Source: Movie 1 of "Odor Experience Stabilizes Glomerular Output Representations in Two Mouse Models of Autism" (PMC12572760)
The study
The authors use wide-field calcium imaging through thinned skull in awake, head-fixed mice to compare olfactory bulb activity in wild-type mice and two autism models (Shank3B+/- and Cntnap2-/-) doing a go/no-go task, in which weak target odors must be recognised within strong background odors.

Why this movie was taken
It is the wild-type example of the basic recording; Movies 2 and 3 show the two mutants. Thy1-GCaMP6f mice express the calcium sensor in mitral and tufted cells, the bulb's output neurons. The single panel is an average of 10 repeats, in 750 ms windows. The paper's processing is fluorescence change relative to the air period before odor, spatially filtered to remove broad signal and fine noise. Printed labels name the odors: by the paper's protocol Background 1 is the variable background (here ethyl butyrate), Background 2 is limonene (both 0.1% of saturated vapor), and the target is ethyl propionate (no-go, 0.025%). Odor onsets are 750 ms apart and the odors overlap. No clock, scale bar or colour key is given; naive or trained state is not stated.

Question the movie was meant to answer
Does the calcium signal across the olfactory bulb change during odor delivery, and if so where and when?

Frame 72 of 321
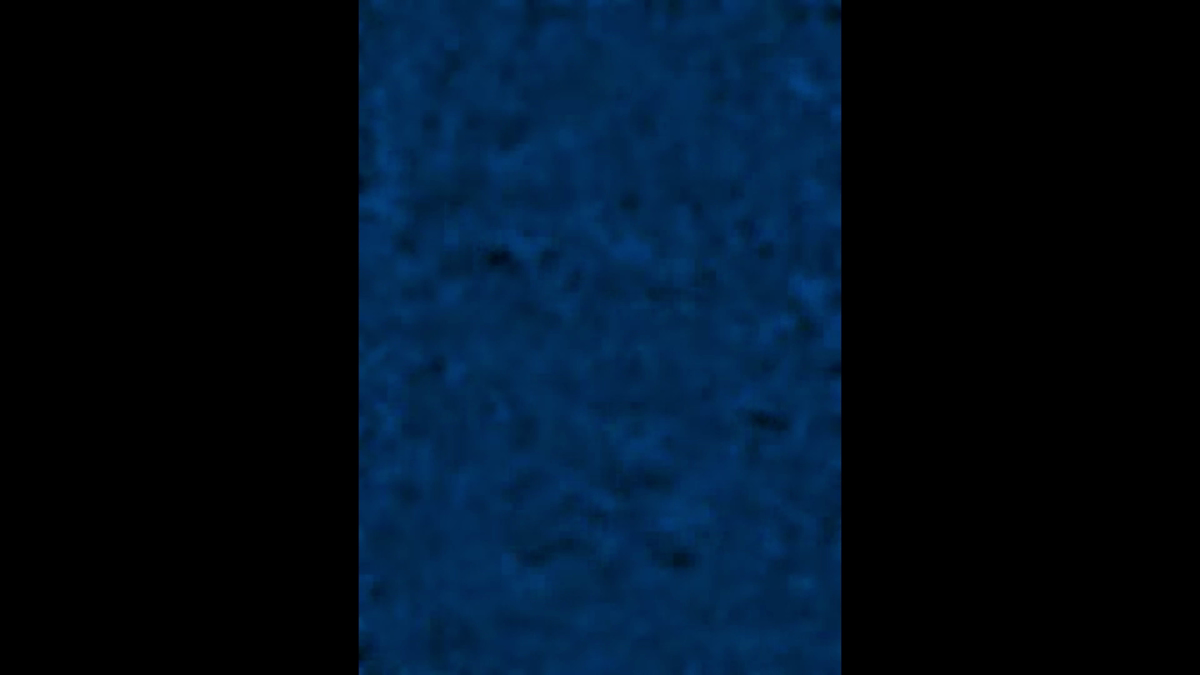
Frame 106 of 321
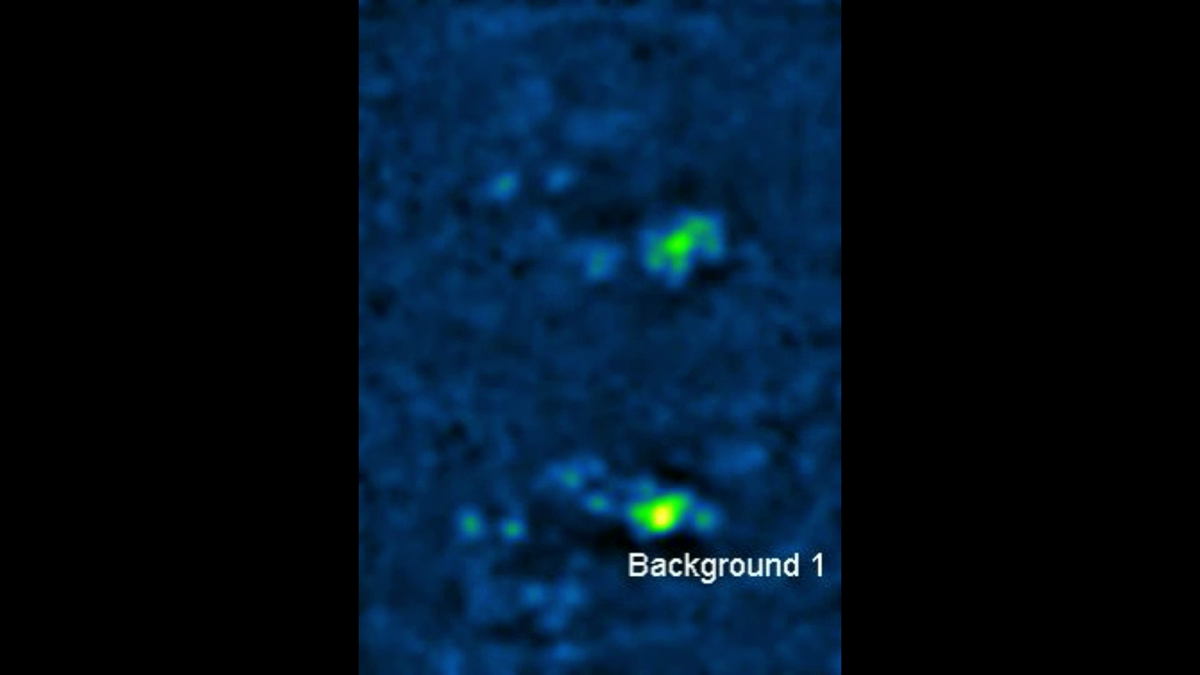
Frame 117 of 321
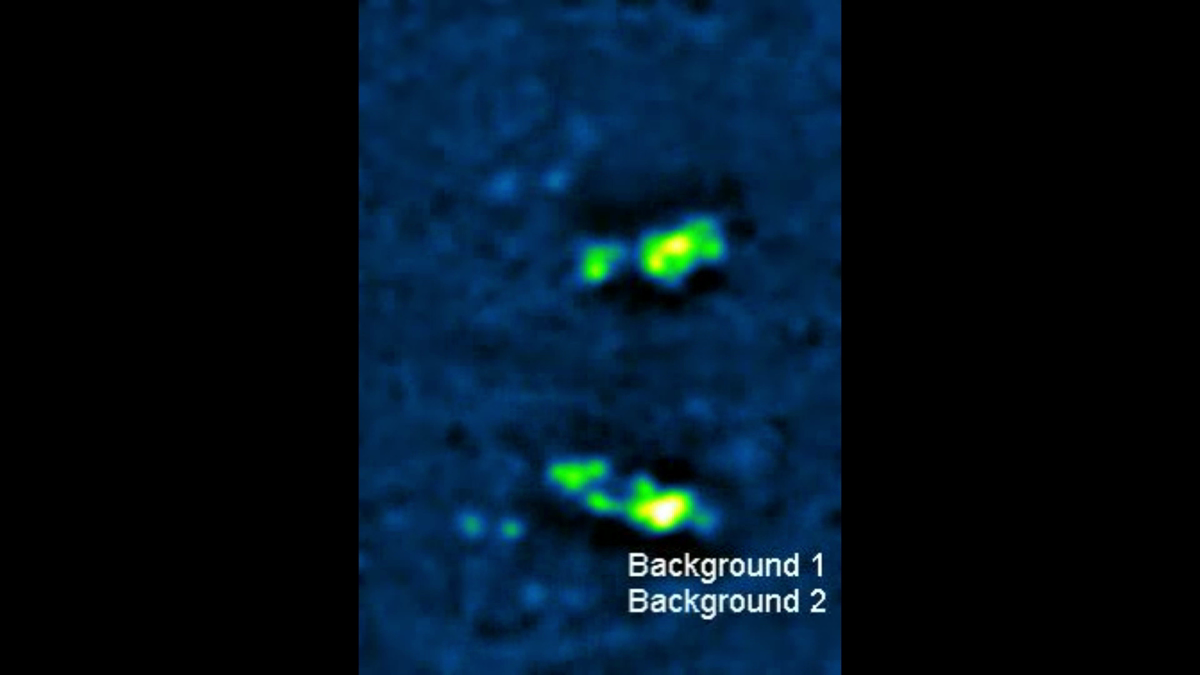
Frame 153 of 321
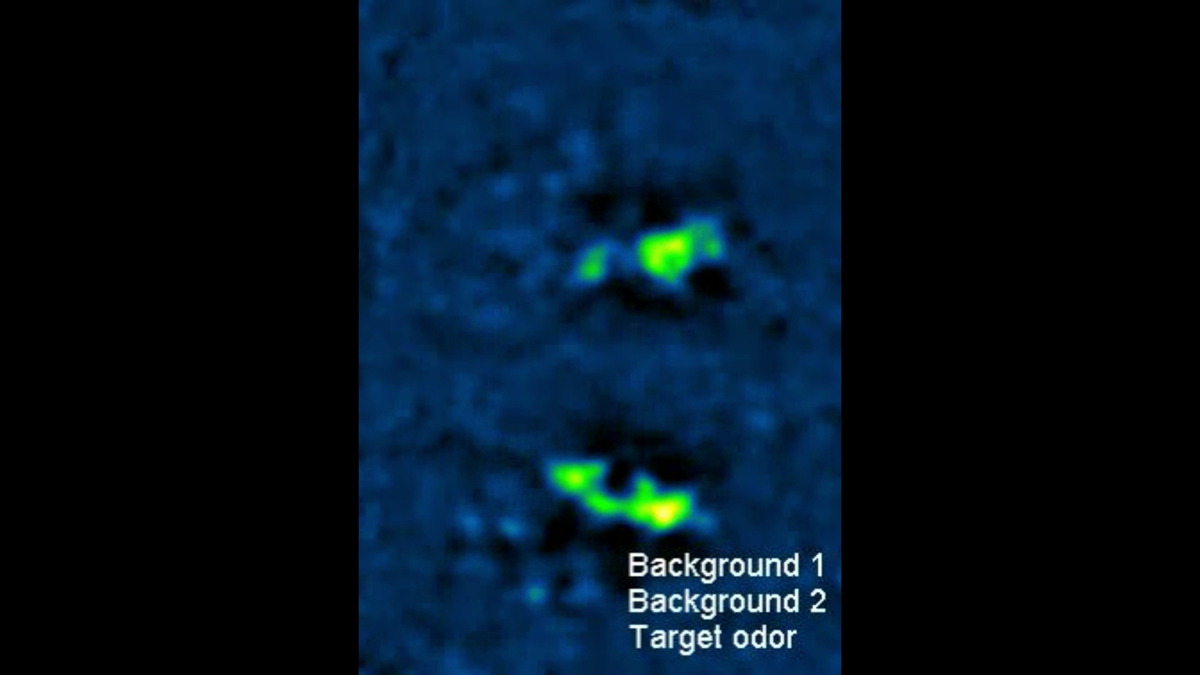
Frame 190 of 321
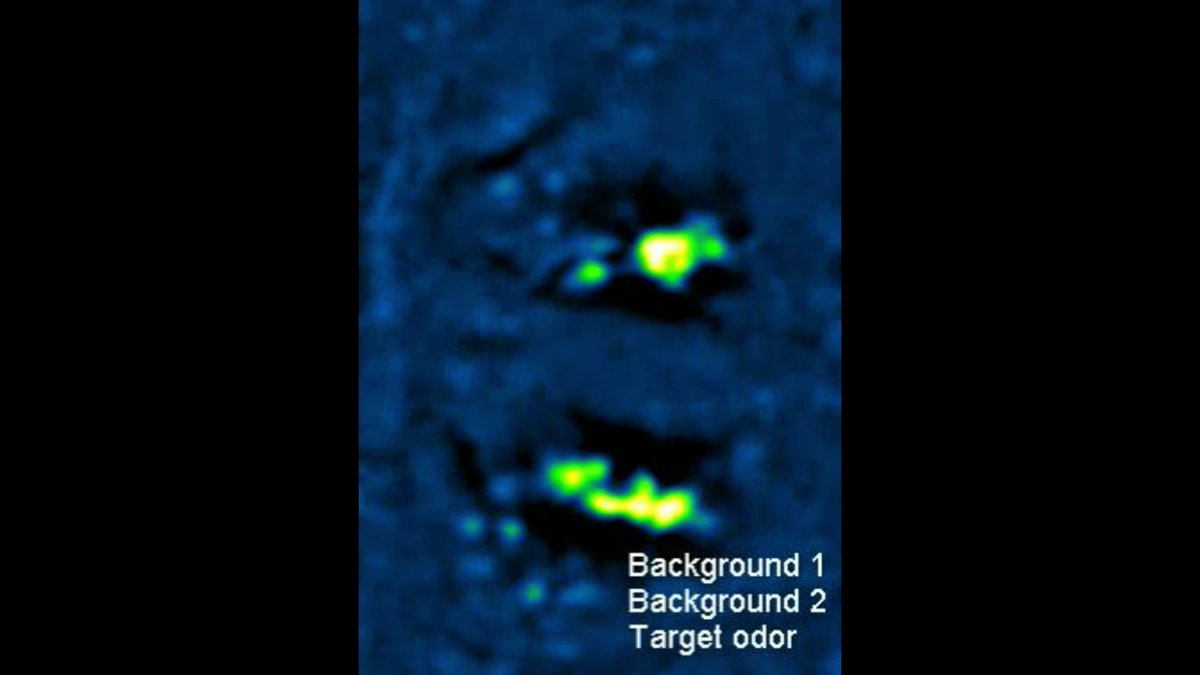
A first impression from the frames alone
A compact pit opens after the neighbouring output cells are already strong, where a pre-odor focus had brightened. Seen: at frames 112-120 both neighbouring groups are already strong but the gap is only mildly dim. By 128 it is a compact dark pit, and it stays dark through 144 and later. The brightest pre-odor focus (frames 37-40) lies at about the same place. Inference: a filter surround should appear with the flanking signal, yet the flanks change little between 112 and 128. This could be a glomerulus with resting or breath-driven activity whose outputs are suppressed with a delay, perhaps by periglomerular or granule cells, possibly helped by limonene (label at 117). The notes treat dark zones as scaling with the clusters; this pit's timing does not obviously fit. Small gains in the flanks, or clipping at the display floor, could still produce it.

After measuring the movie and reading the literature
Late dark gap: mostly a filter shadow
In one movie, a dark spot that opens late between two odor-activated patches of a mouse olfactory bulb is about as dark as the image filter alone would make it, and was probably hidden at first by a brief bright signal, so delayed inhibition is not shown.

The question is whether the output of one glomerulus, flanked by strongly driven neighbours, is silenced with a delay. The decisive tests, unfiltered fluorescence, single trials and sniff times at this site, are not in the files. All that follows concerns one site in one of three movies.

The event is real. The gap stays at or slightly above rest while its neighbours become strong (frames 106-119), then nears the display floor by 127-132. Two of two borders measured alongside reached the floor by 106-112, although three other border sites also deepen late. It is the largest fall in the label-free field, and the site also has about the strongest resting fluctuation there. The pre-odor focus lies within 3 display pixels.

The first reader's inference is not supported. The paper subtracts a 199 um blurred copy before 39 um smoothing, which darkens any gap beside a bright cluster. I applied that filter to the bright flanks alone. The predicted gap is -0.24 z by frame 110 and stays near it. The observed gap lies above the prediction by 0.13-0.31 z at six of six early times, then agrees within 0.03 z at seven of seven times from 130 to 160. The late darkness is therefore about what the filter gives; the early brightness is the anomaly. A brief positive signal, later fading, fits. It partly returns about 0.45 s after the target label.

Several results limit this. The simulation misses other shadows by about 0.1 z, so a dip of that size could hide here. A smaller spatial scale leaves about 0.13 z unexplained, with a worse fit. The non-negative source fit rises and falls but ends slightly below its starting value, and cannot exclude activity below rest.

The cause of the early signal is untested. Eight of nine other resting hot spots also fall between the same windows, and eight of nine follow the pit at rest (r 0.55-0.80), pointing to a shared drive such as sniffing, arousal or movement. Adaptation, sniffing and inhibition that ends the excitation cannot be separated. Limonene came too late to start the fall but could deepen it.

Movies 2 and 3 give no clear repeat (0 of 2). Figure 1E prints the same change without comment; Figures 2 and 4-6 were not opened. Adapting and biphasic outputs are already published (PMC8059884). What remains is a caution about reading dark gaps in filtered maps.

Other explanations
Suppression below rest with a delay (first reader): ~15%. For: real lag, resting activity to lose, the 4.2 um/px result, the 0.46 vs 0.55 source, and borders that also end darker than predicted. Against: flanks alone give the late depth at the preferred scale in 7 of 7 times from 130 to 160 within 0.03 z. Inhibition that only ends the site's own excitation fits the best explanation too; this movie cannot separate it from adaptation or sniffing.
Shared movement or blood-linked brightness rather than output-cell activity: ~15%. For: resting trace correlates 0.55-0.80 with 8 of 9 other hot spots (the ninth 0.24) and 0.92 with a site in the other bulb; resting power near 0.5 and 2.7 Hz. Untested: no sniff or movement record.
Filter surround alone: ~5%. It predicts a dark pit from 110, which was not seen.
Limonene: unlikely for the start (121 is ~0.1 s after its label; first response took ~0.4 s), but it could contribute to deepening after about 134, when the smaller flank also grows (inference).
Clipping: the fall from +0.05 to -0.16 is above the floor (-0.28), so clipping does not create it; it limits late depth.

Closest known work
Nearest: PMC8059884 (opened in passages): glutamate and calcium imaging at mitral/tufted dendrites; adapting, facilitating, suppressive (7.2% of glomerulus-odor pairs) and biphasic (3.5%) responses, spontaneous transients. Same: excitation that adapts or turns over. Differs: measured traces, no spatial-filter shadow. Nothing biological is left as new; what remains is a caution about reading dark gaps in this filtered movie.
PMC8474650 (opened in passages): wide-field and two-photon mitral/tufted glomeruli including Thy1-GCaMP6f 5.11; adapting outputs and diffuse suppressed areas. Differs: repeated odor pulses, center minus surround.
PMC11908152 (opened in passages): awake mitral/tufted glomeruli, suppression growing with excitation. Differs: concentration series, two-photon.
PMC12236928 (opened in passages): early glomeruli suppress mitral/tufted cells of later ones after ~30 ms; much faster than ~0.35 s here.
PMC5719977 (opened in passages): mitral cells adapt to long background odors.
PMC3610170 (opened in passages): awake mitral/tufted activity follows sniffing.

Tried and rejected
A check deconvolution overfitted (removing a 2-cell disc barely changed the prediction). A check no-pit bound: an earlier draft used it to rule out activity below rest; withdrawn, because the resting source is ~0.5 and clipping is one-sided. Threshold 0.12 simulations admit early pit-edge pixels as sources, so the 0.3 threshold is the cleaner test. A check mis-set onsets for Movies 2 and 3; redone in a check. Resting SD correlates with size of late-early change in 3 of 3 movies (0.44, 0.53, 0.66; largest shifted-map value 0.07-0.16), but shared noise or movement could cause it. The mirror-side site with resting r=0.92 lies at a cluster edge; not claimed as the homologous glomerulus.

